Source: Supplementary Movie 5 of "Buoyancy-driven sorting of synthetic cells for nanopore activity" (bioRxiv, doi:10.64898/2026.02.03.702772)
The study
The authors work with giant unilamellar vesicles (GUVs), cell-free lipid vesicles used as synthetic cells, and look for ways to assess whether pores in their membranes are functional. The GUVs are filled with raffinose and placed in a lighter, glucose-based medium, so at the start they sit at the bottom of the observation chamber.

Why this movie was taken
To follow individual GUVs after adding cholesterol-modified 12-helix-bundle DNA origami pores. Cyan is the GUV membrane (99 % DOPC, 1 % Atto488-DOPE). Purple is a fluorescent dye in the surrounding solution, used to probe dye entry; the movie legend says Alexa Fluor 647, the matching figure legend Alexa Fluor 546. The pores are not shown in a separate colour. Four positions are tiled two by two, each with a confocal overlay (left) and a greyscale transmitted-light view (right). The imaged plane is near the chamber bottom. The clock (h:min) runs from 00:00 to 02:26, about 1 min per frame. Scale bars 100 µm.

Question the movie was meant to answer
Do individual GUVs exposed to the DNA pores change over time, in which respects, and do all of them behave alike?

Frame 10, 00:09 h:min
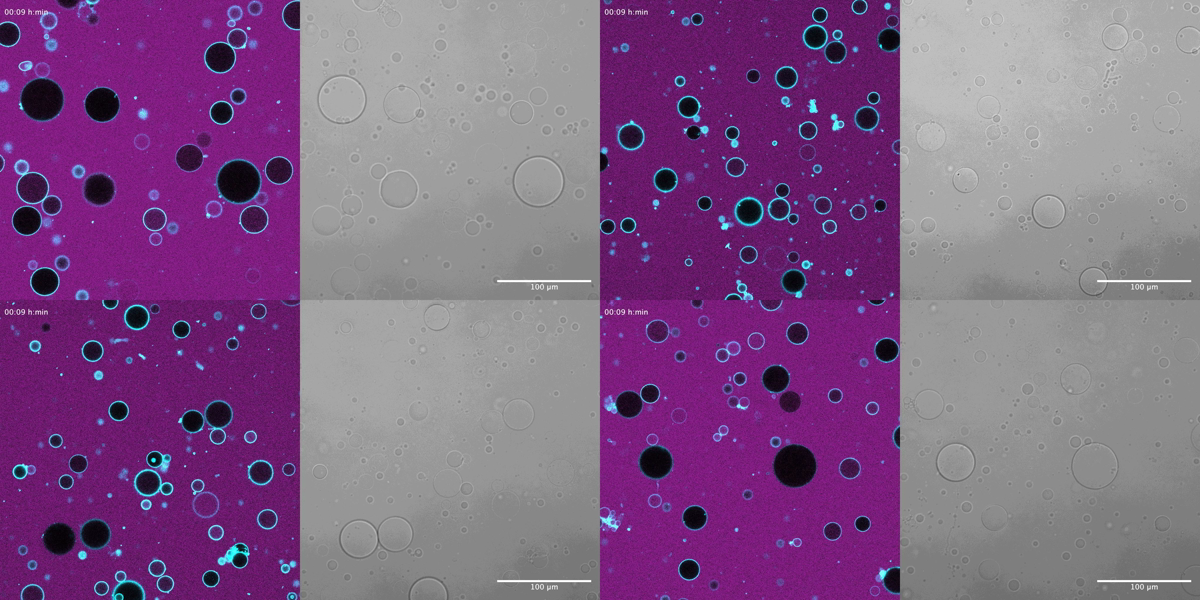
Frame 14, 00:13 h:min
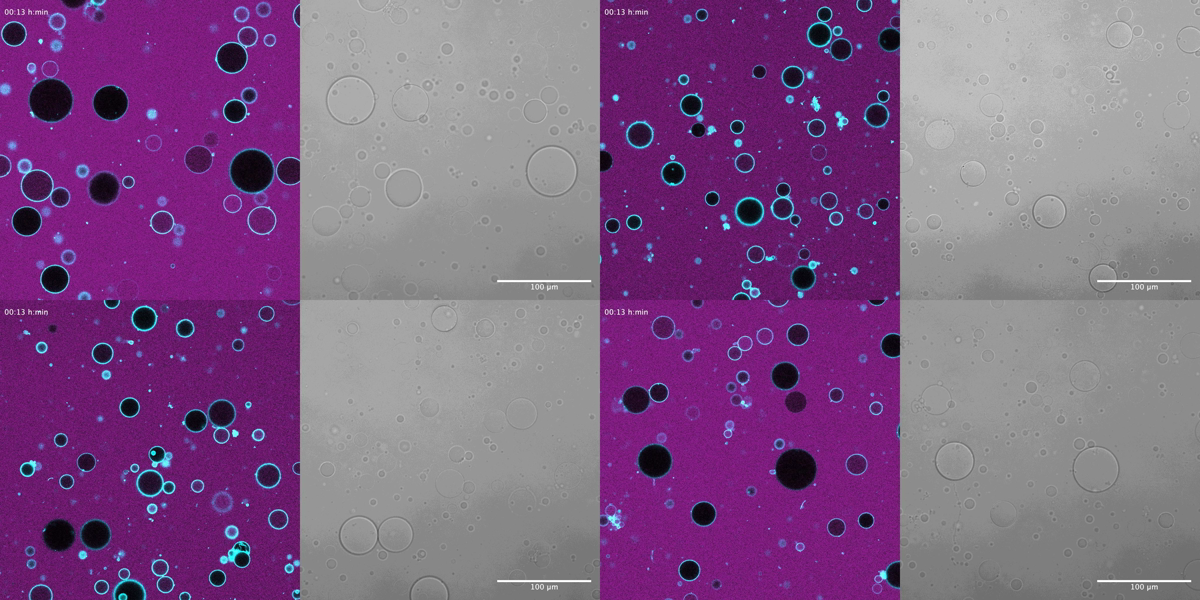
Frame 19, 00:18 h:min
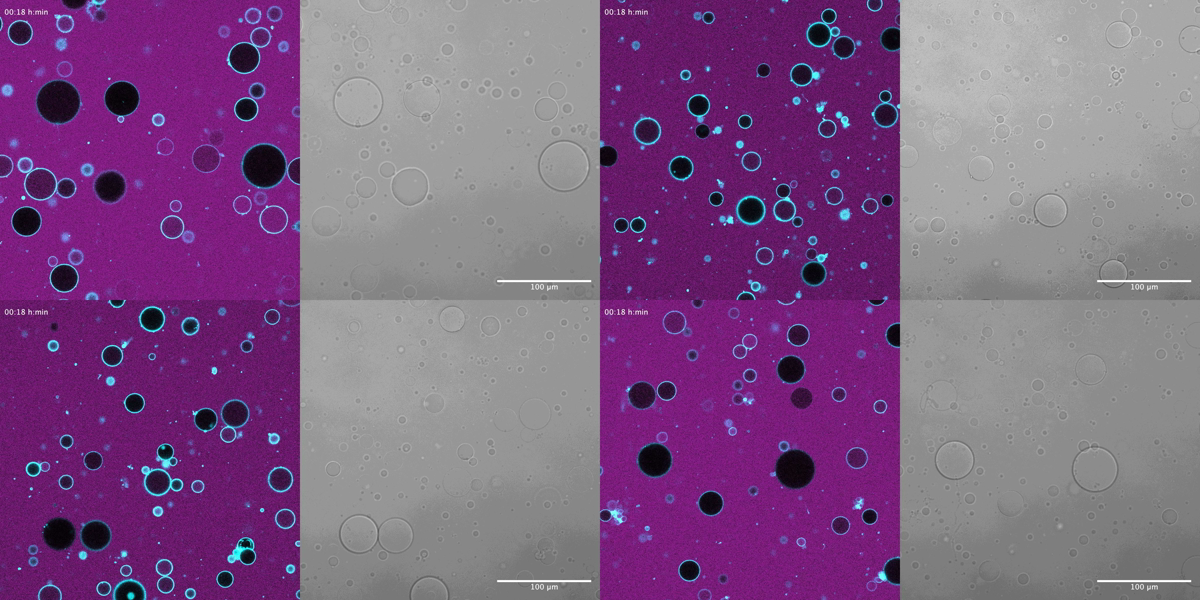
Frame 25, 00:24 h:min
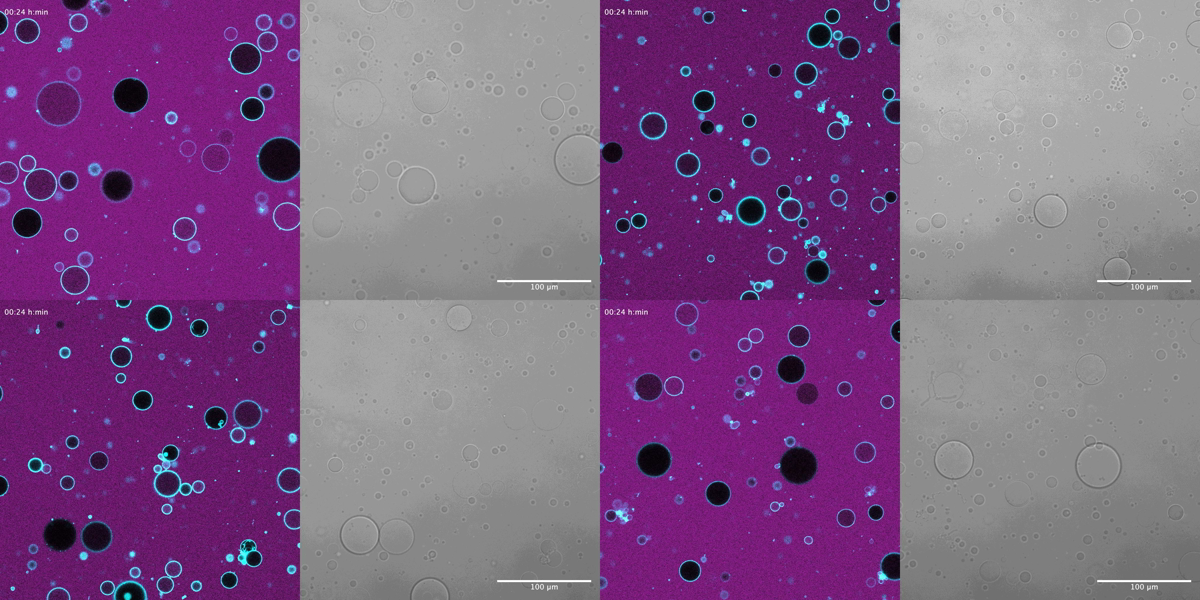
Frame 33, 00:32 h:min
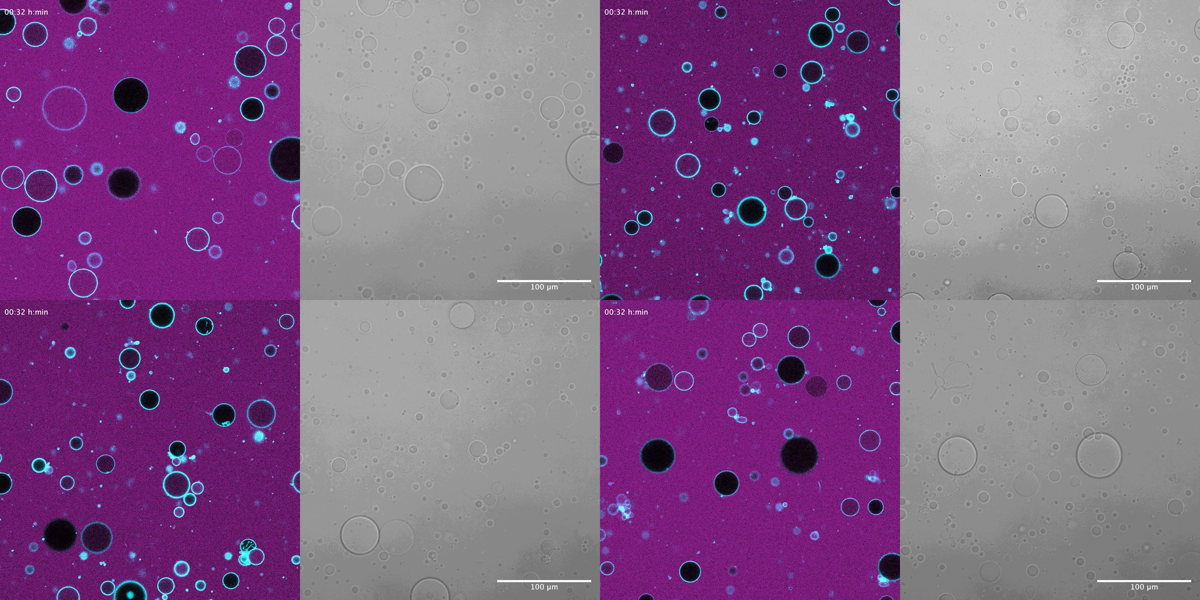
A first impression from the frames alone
One GUV membrane turns from slow leak to abrupt filling while staying round. Seen: the lumen brightens slowly until about 00:22, then rises from under a third to about three quarters of the medium's dye level in roughly two minutes, with the membrane closed and of similar size. Established: with a fixed number of pores, influx should be fastest at the start, when the gradient is largest. Inference: permeability rose suddenly, through cooperative or clustered pore insertion, opening of pores already bound, or a transient larger defect. The background does not predict a switch-like second phase.

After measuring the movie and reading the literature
A leaky vesicle suddenly opens wide, staying intact
One artificial lipid vesicle exposed to DNA pores leaked slowly for over 20 minutes, then within about a minute became roughly 15 times leakier and filled while staying round; what opened, and whether the DNA pores caused it, is untested.

What cannot be tested comes first: the pores are unlabelled, frames are a minute apart, and no pore-free dye time-lapse is supplied. The cause is therefore inferred.

What is seen is clear in one vesicle. For 22 minutes the upper-left vesicle admitted dye so slowly that its lumen reached 27% of the medium. It then passed 44%, 74%, 88% and 95% in four one-minute frames. Constant permeability would give one fixed rate. Instead the rate rose from about 0.005 to 0.042 per minute, broke to about 0.7 and stayed there for the four measurable minutes.

It is not optical. The outline stayed round, sharp and equal in radius to about 1%, and the medium was flat. Of 13 usable neighbours, ten changed by at most 0.1; one already filling also sped up in those frames, so a shared trigger remains possible. Transmitted light shows the refractive rim fading simultaneously, with internal objects retained.

It is uncommon. Four of 62 tracked segments that began dark rose abruptly, three after a slow leak. Only the target kept a steady high rate; the other three slowed before filling completely, which may mean partial closing or an offset plateau. A lasting opening is thus shown for one vesicle only.

Using the paper's pore dimensions and an assumed diffusivity, the flux needs about 200 open pores before the step and 3,300 after. Independent insertion would not do that in a minute. I favour concerted insertion or opening of bound pores (about 45%) over one or a few large defects (about 30%). Swelling and bursting is weak: the small radius fall also accompanies filling elsewhere. A hint that sugar outran dye before but not during the step is uncalibrated, and gradual fillers look similar. Pore-independent damage is open, since magnesium alone makes some vesicles float.

The source paper plots delayed, steep influx in Fig. 4f, and its text reports only influx followed by floating. A 2016 study of another DNA pore described adsorption, a lag and sudden exponential influx, and inferred simultaneous insertion. What is left as new is the measurable, accelerating leak before the break: a new case of a known kind. Labelled pores, second-scale imaging, two probe sizes and a magnesium-only control would decide the mechanism.

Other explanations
1. One or a few large defects, perhaps DNA-stabilised, that may partly close: about 30%. Final flux equals diffusion through one hole of 1 µm radius or a set of smaller ones. For: falling k in 3 of 4 events; a tentative loss of sugar-over-dye preference at the step (rate ratio about 6, 3.6, 2.8 before, 1.1-1.8 during). Against: no visible hole; a bare DOPC hole should reseal in seconds (established) while the target stayed open about 4 min; sugar contrast also ran ahead of dye in gradual fillers 2 and 53.
2. Osmotic swelling then bursting, about 10%. For: fitted radius rose about 2% over f5-f19 and fell about 0.8% at the step. Against: early radius confounded by lateral motion; tracks 260, 53 and 2 also shrink about 1-2% during or after filling, with no swelling beforehand, so the fall may be optical.
3. Membrane debris contact or fusion, about 5%. A bright patch sits on the rim around f22-f28, and 213 adheres to other vesicles; track 53 filled without an obvious attached patch at onset, but gradually.
4. Pore-independent damage (magnesium, surface, light), about 8%. Magnesium alone gives some floating GUVs. Track 14 speeding up in the same frames leaves a shared trigger open.
5. Focus, drift, display or duplicate-frame artefact: about 2%.
6. Constant permeability: rejected for this GUV.
7. Smooth acceleration only: present before the step and sufficient for tracks 2, 14 and 53, but 0.042 to 0.73/min in the target is a break at this frame rate.

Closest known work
Nearest: PMC5036142 (opened), DNA T pore on GUVs: pores adsorb at once, then "after a time delay of t≈1 h, a sudden influx" of roughly exponential form; rates scale with vesicle area, read as simultaneous insertion of a number of channels; pore-free control negative. Same: quiet stage, then sudden exponential filling of an intact GUV. Left as new: the earlier stage is a measurable, accelerating leak, followed by a break in rate in the same vesicle (3 of 62 segments; steady afterwards in 1).
PMC6906287 (opened), 9 nm DNA pore: rapid single-frame (10 min) filling events analysed; slow multi-frame filling set aside as leaky bilayer. Here both modes occur in one vesicle.
PMC5906680 (opened): DNA pores tether first, insert slowly and cluster; no GUV influx steps in the passages read.
PMC9280716 (opened): peptide leakage in thousands of GUVs; rupture and slow leakage not separated in its event definition.
PMC4197780 (abstract only): swell-burst cycles with transient pores.
No paper with the same two-phase record for DNA pores was found in the searches made (openly licensed titles and abstracts only), which is weak evidence of absence.

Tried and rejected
First population pass normalised by the wrong column; redone. Track 87's jump at f36 is a tracker switch; track 211's jump at f42 was not checked and is not counted. Track 213's later drop is a tracker or plane change. A wrong-position crop was replaced by a track-following strip. Radius fall as proof of bursting: rejected. Steady high rate as a general feature: rejected, 1 of 4 abrupt events. Sugar selectivity in GUVs 2, 53 and 86: signal too weak or noisy, and where readable it does not single out the target. My earlier draft counted 13 of 15 quiet neighbours; the correct count is 10 of 13 usable tracks.

